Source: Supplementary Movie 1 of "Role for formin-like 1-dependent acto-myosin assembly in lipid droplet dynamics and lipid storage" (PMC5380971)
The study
The authors found non-muscle myosin IIa (NMIIa, a motor protein that works on actin filaments) among proteins associated with lipid droplets, the cell's fat stores. They use imaging, depletion and inhibitors in human cells to ask what it does there.

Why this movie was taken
It follows NMIIa near droplets in a living cell. Human osteosarcoma U2OS cells were transfected with GFP-NMIIa and given 400 µM oleic acid overnight to load droplets. Left panel: merge, with GFP-NMIIa green and droplets (LipidTOX deep red dye) red. Right panel: a greyscale view that appears to be the droplet channel alone, with the clock. The arrow marks a GFP-NMIIa site of interest; arrowheads mark droplets the authors follow. Live Airyscan superresolution microscopy, one image every 633 ms; the clock runs from 0.00 to 2.53 s, about 5 distinct time points, each held for many file frames. Scale bar 1 µm.

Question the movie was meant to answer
Where is NMIIa relative to neighbouring lipid droplets, and do its signal and the droplets' positions change over time?

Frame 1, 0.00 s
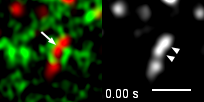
Lipid droplets store fat as a core of neutral lipid wrapped in a phospholipid monolayer and its proteins. These U2OS cells, fed oleic acid overnight, have esterified much of it into triacylglycerol, and LipidTOX reports that stored lipid. NMIIa is known from other work to assemble into bipolar filaments about 300 nm long (PMC5829915), whose heads use ATP to pull actin filaments past one another. Such filaments could squeeze, tether or separate organelles of this size; the movie asks whether NMIIa sits where it could act on droplets, and whether its signal and their positions change together.

At the start, two small droplets, each about 0.25 µm across at half brightness and so close to the resolution limit, lie in close contact. Their lipid signals merge into one rod, with centres roughly 0.3 µm apart, and a third droplet sits at one end. GFP-NMIIa forms a patchy meshwork through the cytoplasm, and some of it lies along both flanks of the followed droplets, with weaker signal reaching their junction at the arrow. NMIIa is therefore next to the contact, but one time point cannot show force or attachment. The droplets may be merely touching, or joined by a lipid neck during fusion or division; near the Airyscan resolution limit, these look alike. Actin is unlabelled, so its involvement here is inferred.

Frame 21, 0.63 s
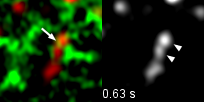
The two followed droplets are starting to come apart, or at least to become distinguishable. Their shared rod now shows a shallow waist between a brighter droplet and a dimmer one, and their centres lie slightly farther apart, by well under 0.1 µm. Lipid signal still bridges them, so a lipid neck or simple contact both remain possible. GFP-NMIIa now overlaps the brighter droplet and the junction at the arrow, while a strong patch on the opposite flank extends away as a bar. The signal along the arrow-side flank has weakened.

NMIIa pulling on actin beside the junction could be drawing the droplets apart, but droplet rotation or thermal jostling could expose the same waist. The surrounding NMIIa meshwork also rearranges within 0.63 s, probably more by filaments moving through the focal plane than by assembly, which is usually slower. A neighbouring droplet almost vanishes over the same interval, so dimming here probably reflects focus rather than lipid loss.

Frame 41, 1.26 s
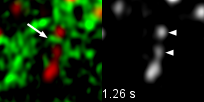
The two followed droplets have now separated: the lipid bridge is gone and a dark gap divides them in the droplet channel. The movement is one-sided. The brighter droplet shifted away by roughly 0.2 µm, nearly its own apparent width, while its partner stayed put against the third droplet. This makes rotation or a focus change alone less likely than at 0.63 s. Both droplets also lose close to half their lipid signal while the third keeps its own, so some tilting or movement out of focus probably accompanies the parting, and a neck too thin or dim to detect could persist.

GFP-NMIIa no longer overlaps the departing droplet's centre. A short band now lies at the arrow, under that droplet and in the gap, while the strong bar on the opposite flank has weakened and broken up. The band is about as strong as the NMIIa already at the junction at 0.63 s, roughly twice the level at the start. NMIIa thus built up at the contact before a gap was visible, the order expected if pulling on actin helps part the droplets. The order alone does not prove this: about a quarter of similarly labelled places in the restless meshwork brightened as much over that first interval. The droplet's speed, about 0.3 µm/s, is only slightly above the 0.15–0.27 µm/s at which NMIIa moves actin in vitro (PMC10480317); a microtubule motor could also produce it. Whether this was fission or lost contact remains unresolved.

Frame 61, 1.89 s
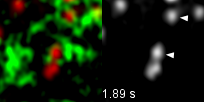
The separated droplet is now well clear: it moves another 0.5 µm farther away, about doubling the distance between droplet centres. Its partner stays docked against the third droplet. With such a wide lipid-free gap, a persisting neck is now unlikely. The path is not straight: this run turns by roughly 55° from the previous step and lies close to the axis along which the pair was first aligned. The long outward step still favours directed transport or release of tension over thermal jostling, although tracking across 0.63 s steps assumes this is the same droplet.

The NMIIa band at the former separation site has largely gone, leaving only thin signal crossing the gap. NMIIa now borders the moved droplet and flanks the partner, with a small patch beside the partner's junction with the third droplet. NMIIa was therefore at the site only transiently, compatible with a brief local action but not proof of it. At about 0.8 µm/s, this run is several times faster than NMIIa moves actin in vitro, so a microtubule motor or recoil probably carries the droplet after release. The partner's lipid signal returns to about its starting level, which is probably a focus change. Brightness alone cannot exclude that the departing droplet fell back onto it while another droplet entered focus.

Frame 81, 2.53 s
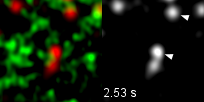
The freed droplet has almost stopped. It moves only about 0.1 µm farther, no more than its unmarked neighbours shift, so this step could be ordinary jostling. A fast run followed by a pause fits either a microtubule motor that stalls or detaches, or recoil that has spent its tension. Lipid does not reappear in the gap, so the separation has held for about 1.3 s.

NMIIa has now almost vanished from the space between the separated droplets. Its signal also falls by about a fifth across the whole field, so the clearing is not all specific to the gap and may partly be focus or bleaching. Weak signal remains at the moved droplet's far edge, and the strong patches beside the partner have shrunk, probably through filaments moving or leaving focus. NMIIa overlaps one flank of the partner's junction with the third droplet, yet these two stay joined and their centres even draw slightly closer. NMIIa beside a contact is therefore not enough for separation on this timescale. The movie links transient NMIIa with one separation, but cannot show that its motor activity caused it; that needs inhibition or depletion.

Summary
Lipid droplets store triacylglycerol in these oleate-fed cells. NMIIa, known from other work to form bipolar filaments that pull on actin, lies around them in a shifting meshwork. At 0.00 s two followed droplets share a continuous lipid signal, with NMIIa along their flanks and weakly at their junction. By 0.63 s a waist appears, and NMIIa overlaps the junction, at about twice its first level, and the brighter droplet. By 1.26 s the two are separate, with centres about 0.5 µm apart and a short NMIIa band at the separation site. By 1.89 s the freed droplet has apparently moved another 0.5 µm, and that band has largely gone. By 2.53 s it has nearly stopped, about 1.1 µm from its partner, which remains against a third droplet. Local NMIIa-actin pulling could have parted the pair. A microtubule motor or recoil probably contributed to the faster run. Actin and microtubules are unlabelled, so these forces are inferred.

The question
The movie answers the descriptive question clearly for this one pair, but the causal question only partly. NMIIa lies beside the droplets at 0.00 s, overlaps the junction at 0.63 s, occupies the separation site at 1.26 s, and has largely left the gap by 1.89–2.53 s. The droplets go from joined (0.00–0.63 s) to separate (1.26 s) to about 1 µm apart (1.89 s), and stay apart. NMIIa therefore builds up at the contact one time point before the gap is visible, and leaves after it. Whether NMIIa drove the parting is unresolved: about a quarter of similar places in the meshwork brightened as much at the same time, the later NMIIa loss is partly field-wide, and focus shifts alter both signals. Companion movies from the same study show NMIIa between another pair as it parts over minutes, and actin between another pair, which supports the pattern, but these are chosen events and not tests of cause. Fission of one droplet and parting of two touching droplets also remain indistinguishable.

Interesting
First, the freed droplet ends close to another droplet at 1.89–2.53 s, so it may be exchanging one contact for another. The proximity is clear; contact is uncertain, and a different droplet could have entered focus. Faster volumetric imaging with a membrane-contact reporter would test this.

Second, the run is one-sided and uneven: about 0.3 µm/s, then about 0.8 µm/s after a turn of roughly 55°, then nearly stopped. The first speed is near the 0.15–0.27 µm/s of NMIIa-driven actin movement in vitro (PMC10480317); the second is well above it. This could mean a microtubule motor takes over after release, or stored tension relaxes. I am moderately confident of the pattern, less of the cause. Labelling microtubules, then comparing nocodazole with blebbistatin, would help separate these.

Third, the partner loses more than half its lipid signal by 1.26 s and regains it by 1.89–2.53 s, while the third droplet dims late and draws slightly closer. Because the partner only returns to about its starting level, focus or rotation is more likely than lipid transfer. Brief re-merging with the departed droplet, if tracking swapped droplets, is a less likely alternative. Integrated volumes from fast z-stacks, with one droplet photoconverted, would settle both.

